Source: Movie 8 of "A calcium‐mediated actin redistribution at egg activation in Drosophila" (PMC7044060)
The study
The authors use live imaging, drugs, genetics and physical manipulation to examine how calcium and the actin cytoskeleton relate to each other when mature Drosophila eggs are activated. Dissected mature oocytes can be activated ex vivo, without sperm, by placing them in certain hypotonic buffers, in which they take up fluid and swell.

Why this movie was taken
It repeats the two-marker recording with a second activation medium, modified Robb's Buffer, which replaces the isolation buffer. One mature egg chamber co-expresses GCaMP3 (top, cyan, brighter when calcium rises) and the F-actin marker F-Tractin.tdTomato (bottom, magenta); both panels show the same egg chamber at the same time. No drug or mutation is mentioned. Zeiss LSM880 confocal z-stacks, reconstructed in Imaris. 60 frames, about 32 s apart by the printed clock, which runs from 0 to about 31 min (the caption says 25 min). Whether clock zero is the moment of buffer addition is not stated. Scale bar 30 µm. Anterior and posterior are not labelled; the paper places the dorsal appendages at the anterior.

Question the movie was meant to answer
How do the calcium and F-actin signals change over space and time in the egg after Robb's Buffer is added, and how do the two compare?

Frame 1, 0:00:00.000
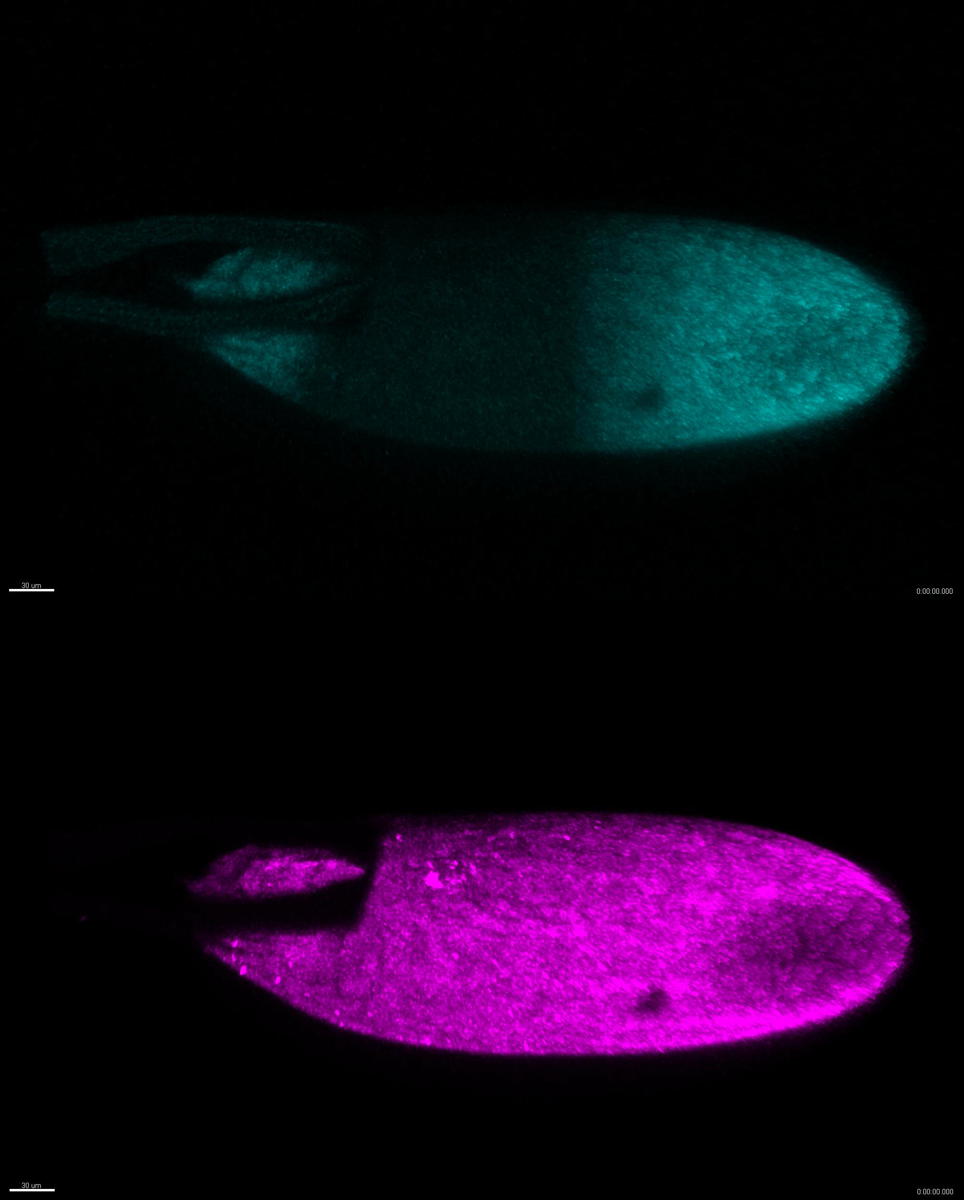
This is a mature Drosophila egg chamber, a single giant oocyte inside its eggshell, with the dorsal appendages marking the anterior end. Such oocytes normally wait in metaphase I until ovulation, when swelling and mechanical stress activate them without sperm. In earlier work, this opens mechanosensitive Trpm channels at the plasma membrane. Calcium enters and a wave, sustained by IP3 receptor release from internal stores, crosses the egg from one or both poles (PMC7252351). Robb's Buffer substitutes for that trigger here, and the movie asks whether cortical F-actin reorganises along with calcium.

Activation has already begun at clock zero. GCaMP3 reports high calcium through roughly the posterior half, ending at a fairly sharp front across mid-egg, while the central cytoplasm ahead of it remains near baseline. The anterior tip, around the appendage bases, is also raised, suggesting a second initiation site, although one frame cannot show where either region started or which way it is moving.

F-Tractin labels actin across the whole egg surface, with a few bright anterior clusters and no step at the calcium front. It is distinctly weaker over part of the posterior end, more so than GCaMP3 is there, but one frame cannot tell an early actin loss from the egg's resting pattern or its curvature. The appendages shadow the anterior, and the small dark ventral patch dims both markers, so it is not a calcium feature.

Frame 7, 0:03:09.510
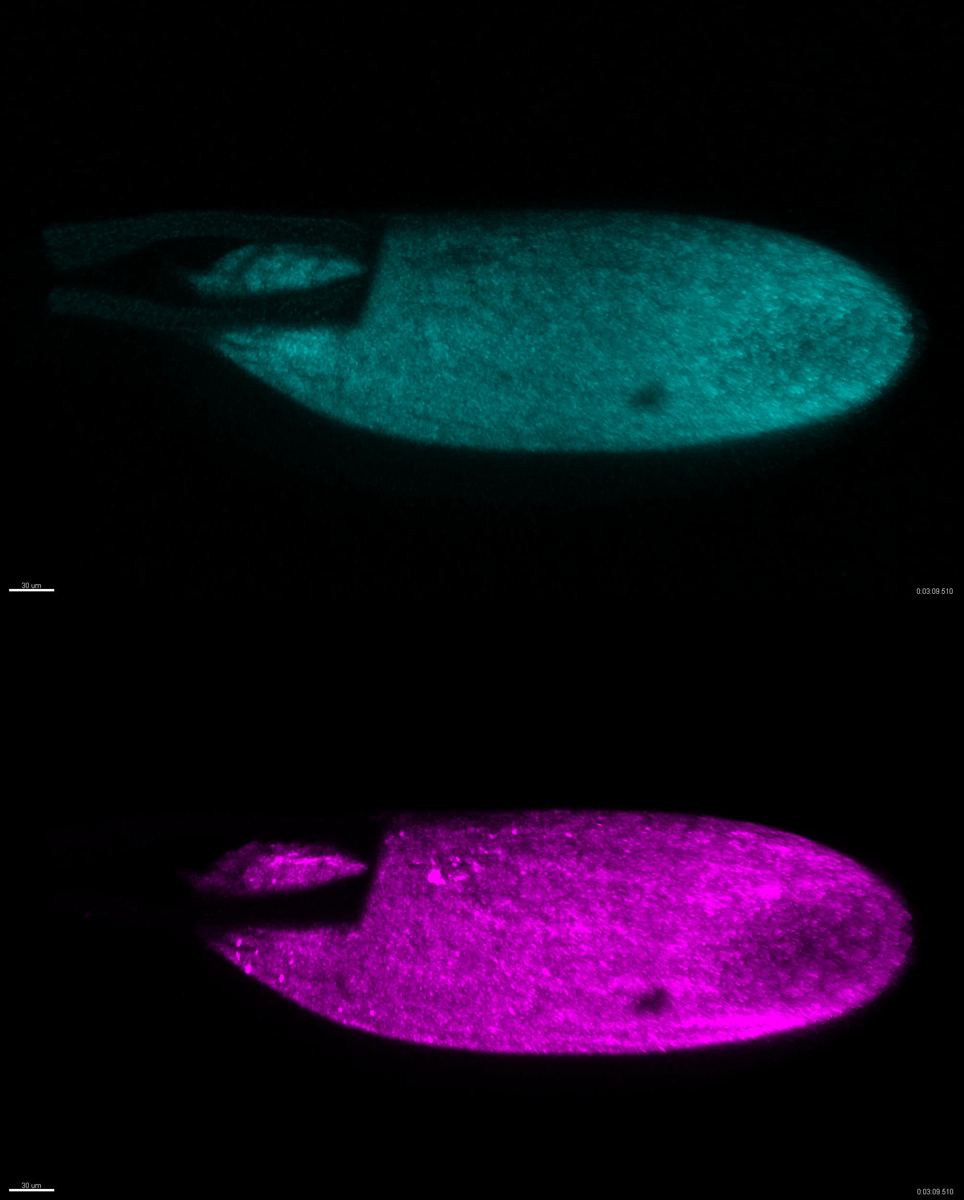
The egg completes its calcium rise by closing two waves on each other. The anterior region spreads posteriorly while the posterior front advances anteriorly. The quiet mid-egg band narrows over the first minute and is gone by about 95 s. This supports two initiation sites, although both started before the recording. The anterior front moves at roughly 1 to 1.5 µm/s and the posterior one at about half that. Both are too fast for simple diffusion of calcium over this distance and fit regenerative release, probably through IP3 receptors, each stretch of cytoplasm triggering the next.

After the fronts meet, no further wave is seen, as expected if stores behind them are depleted or refractory. GCaMP3 keeps climbing in the mid-egg to 3 min and stays high at both poles, with no clear recovery, so release or entry still outweighs clearance.

F-Tractin shows no front moving with calcium, and the anterior clusters persist. Its loss is local: signal at the posterior pole falls by about a sixth, while the mid-egg dips only a few percent in the first minutes and then holds. Cortical actin may therefore be starting to disperse at the pole where calcium has been high longest, and the wider reorganisation clearly lags the calcium rise.

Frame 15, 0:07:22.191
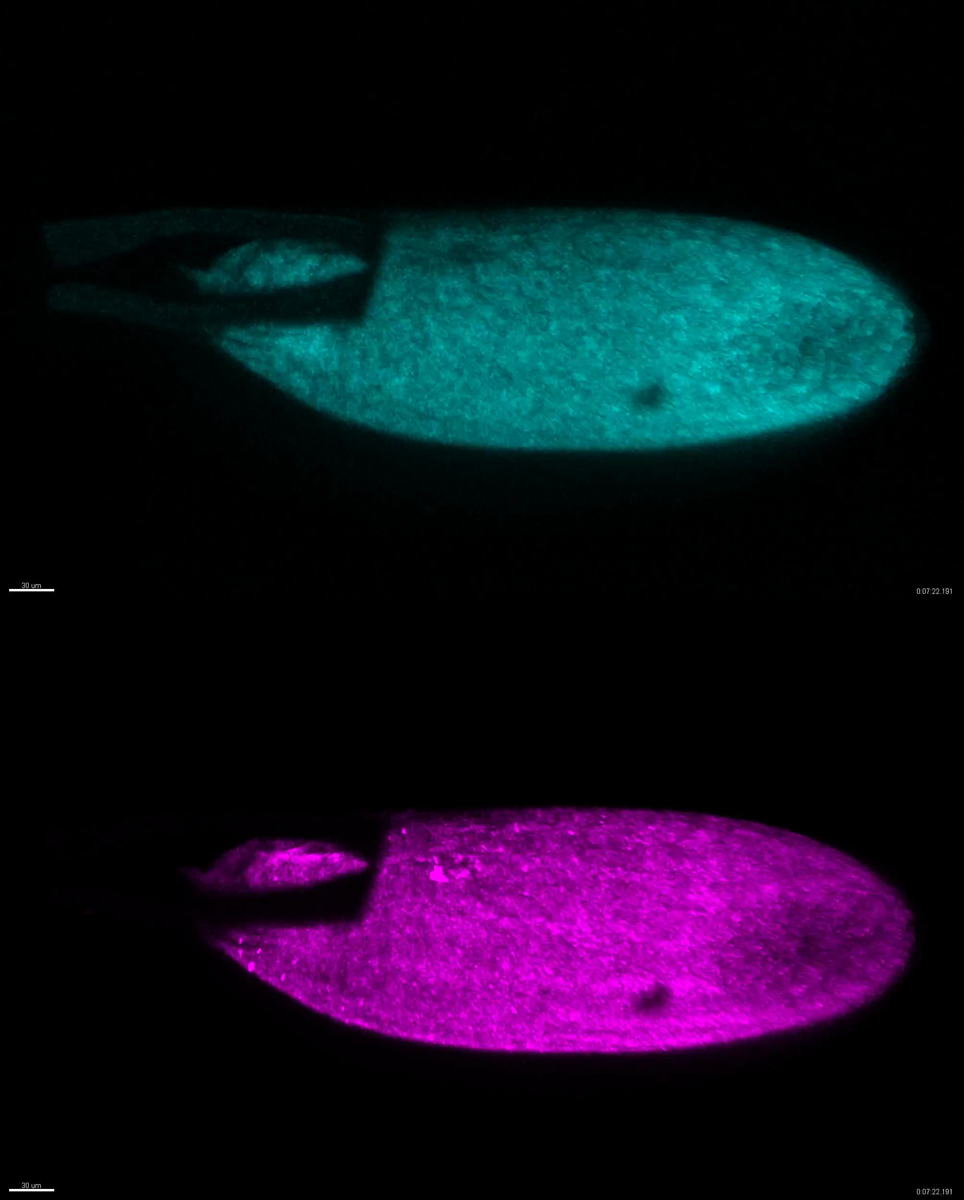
The egg is still building its calcium signal rather than recovering. After the fronts merged, GCaMP3 climbed gradually to 7 min along most of the egg, without a new front or pulse, while the posterior pole stayed nearly level. A slow rise like this probably reflects continued entry through open plasma-membrane channels, or continued store release, outpacing the pumps, rather than another regenerative wave.

Cortical F-actin has begun its own, much slower wave. A boundary of falling F-Tractin moves forward from the posterior pole, from about 30 µm to about 100 to 140 µm ahead of it, at roughly 0.3 µm/s, and takes the bright posterior-lateral cortex with it. Ahead of the boundary the mid-egg cortex holds or brightens by a few percent, and the anterior clusters persist. GCaMP3 rises where F-Tractin falls, and the unaffected mid-egg argues against bleaching or lost focus, so this is probably cortical actin dispersing in a front minutes after calcium rose there. The outline barely changes, so any swelling is small here.

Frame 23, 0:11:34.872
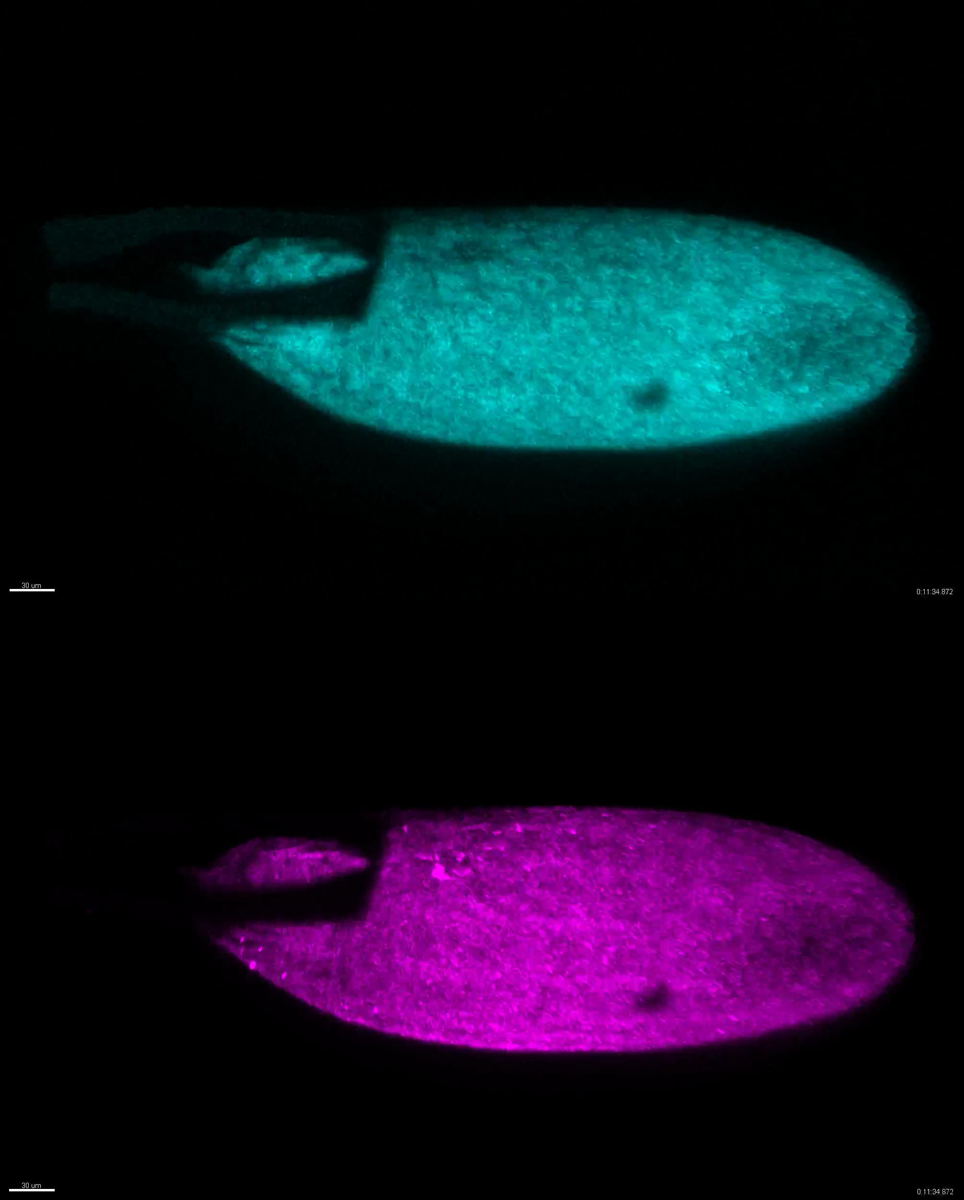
Two slow F-actin fronts now close on the mid-egg, repeating the geometry of the calcium rise about ten minutes later. The posterior front of falling F-Tractin advances past the posterior third to the edge of mid-egg, and from about 7:30 a second loss starts at the anterior tip and spreads backward past the appendage bases, at roughly 0.5 µm/s. The mid-egg between them does not fade. It brightens slightly, by a few percent, before the fronts reach it, so bleaching cannot explain the pattern. Cortical actin is probably being dispersed from both poles inward, perhaps after a small local gain. The slow speed suggests that a step downstream of calcium, such as actin-severing factors or Rho-family signalling, sets the pace, although nothing here reports them. The bright anterior clusters persist.

Calcium keeps climbing meanwhile. GCaMP3 brightens steadily through the mid-egg and anterior, with no new front or pulse, while the faint appendages hardly change, so this is unlikely to be a shift in illumination. Entry or store release therefore probably still exceeds clearance by pumps. The posterior end gains least, perhaps because its response is closer to a plateau. The outline is stable, so sustained calcium is not accompanied by obvious further swelling.

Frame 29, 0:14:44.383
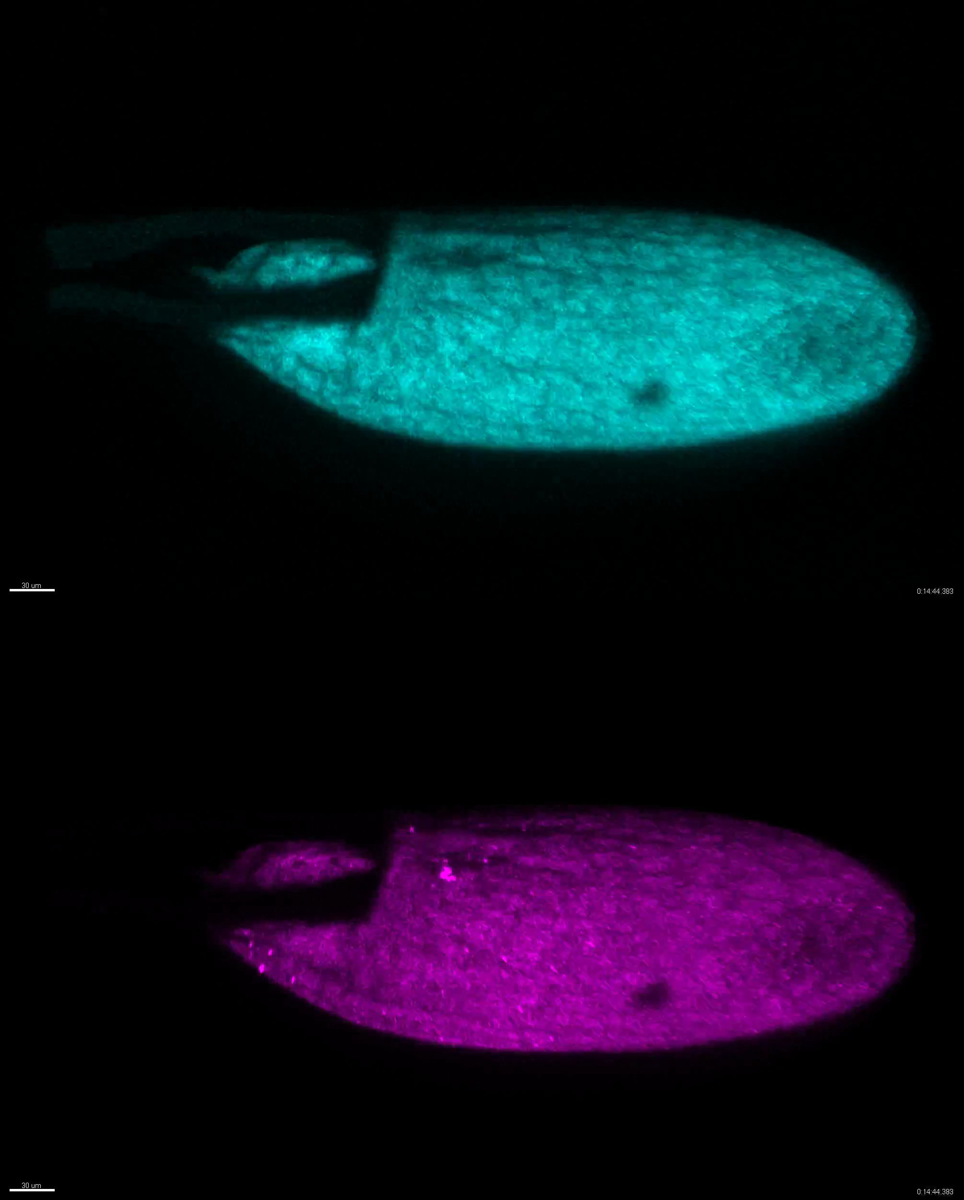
The two F-actin fronts meet, and the remaining mid-egg band loses its F-Tractin. Mid-egg and ventral signal, almost steady until 12 min, drops by about a tenth between two successive images near 12:40 and keeps falling to 14:44, whereas the posterior third, already faded, hardly changes. GCaMP3 dips by only a few percent at that moment and then rises again, so actin dispersal is likelier than an optical loss, although the abrupt step coincides with a change in surface shape that probably exaggerates it.

The surface reorganises at the same time. Dark, roughly lengthwise creases form in both markers, especially dorsally behind the appendages. The dorsal-anterior cortex jerks posteriorly by about 4 µm, most of it within a minute, and the mid-egg cortex by about 2 µm, while the appendages and posterior pole stay put. The cortex is therefore shortening ahead of the posterior third, probably by local contraction or by slackening and buckling as its actin support goes. The bright dorsal cluster persists with a few small satellites as others fade or disappear into creases. Fine puncta stand out at mid-egg, either new actin foci or existing ones unmasked as the diffuse signal falls.

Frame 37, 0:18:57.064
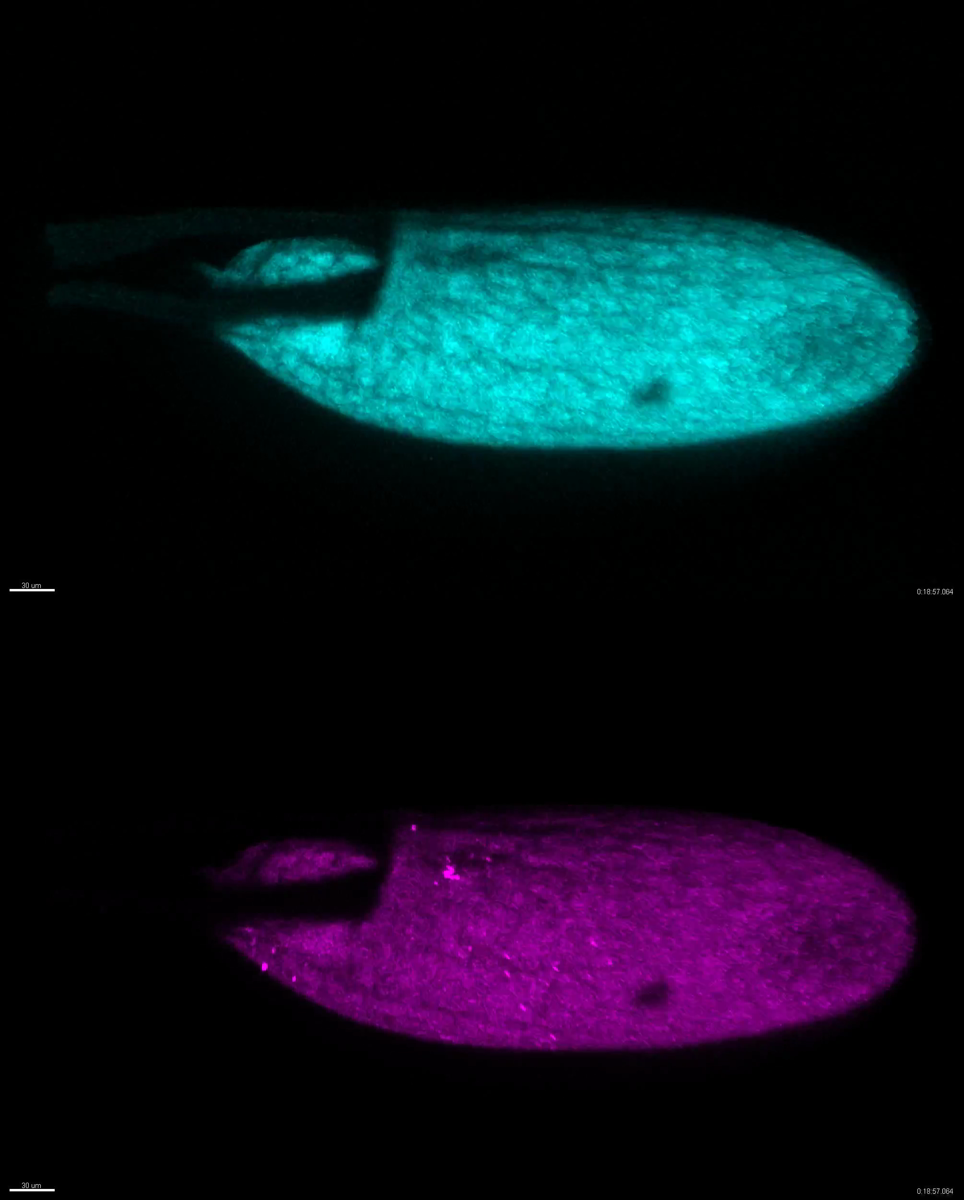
The egg holds its calcium high and finishes dispersing diffuse cortical F-actin in the mid-egg, now by slow drift. GCaMP3 still edges upward almost 19 minutes into the recording, most clearly through the mid-egg, while it has levelled off at the poles. There is no new front and no clear recovery. Clearance is therefore still not winning, probably because of persistent entry or leaky stores.

F-Tractin fades by a further seventh or so in the mid-egg and more along the ventral cortex, but by only a percent or two in the posterior third, where the fronts passed earliest. The cortex is thus becoming more even along its length. The near-steady posterior also shows that bleaching is slow, so continued actin dispersal probably explains most of the mid-egg loss.

The bright dorsal cluster persists with several small satellites. The fine mid-egg puncta differ from one moment to the next, suggesting actin foci that turn over or move through the cortex, though noise contributes. The creases and outline hold steady, so the faster reshaping has paused and no obvious further swelling occurs.

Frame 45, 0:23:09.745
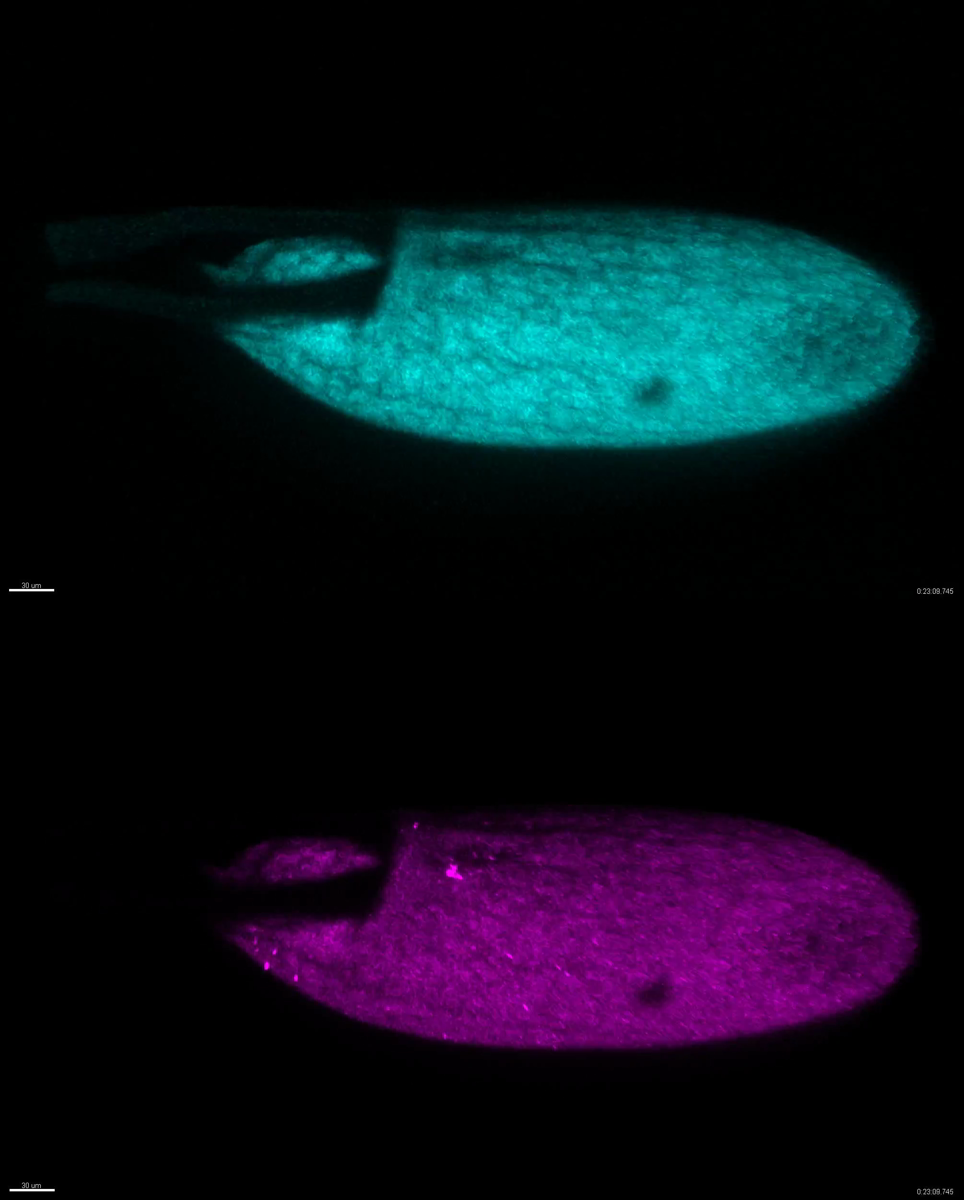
The egg starts its calcium recovery, and the poles lead. GCaMP3 peaks at about 18 min toward the posterior and about 20 min at mid-egg, then declines with no sharp front. By 23 min it has lost about a quarter at both tips but only about a tenth at mid-egg, so the regions that rose first are falling first. Pumps at the plasma membrane and the stores have probably begun to outpace entry and release, perhaps as channels close. Calcium is still well above the first frame's quiet mid-egg, so recovery is slow so far. Bleaching or a focus change could contribute, but neither alone explains why the signal turns over so late or why F-Tractin does not fall with it.

Cortical F-actin changes much less. F-Tractin fades only slightly further, mainly at mid-egg, without a front or any rebuilding as calcium falls. The dorsal cluster persists, while the mid-egg puncta keep changing, consistent with turnover of small actin foci. The creases remain and the outline is stable, so there is no obvious further swelling.

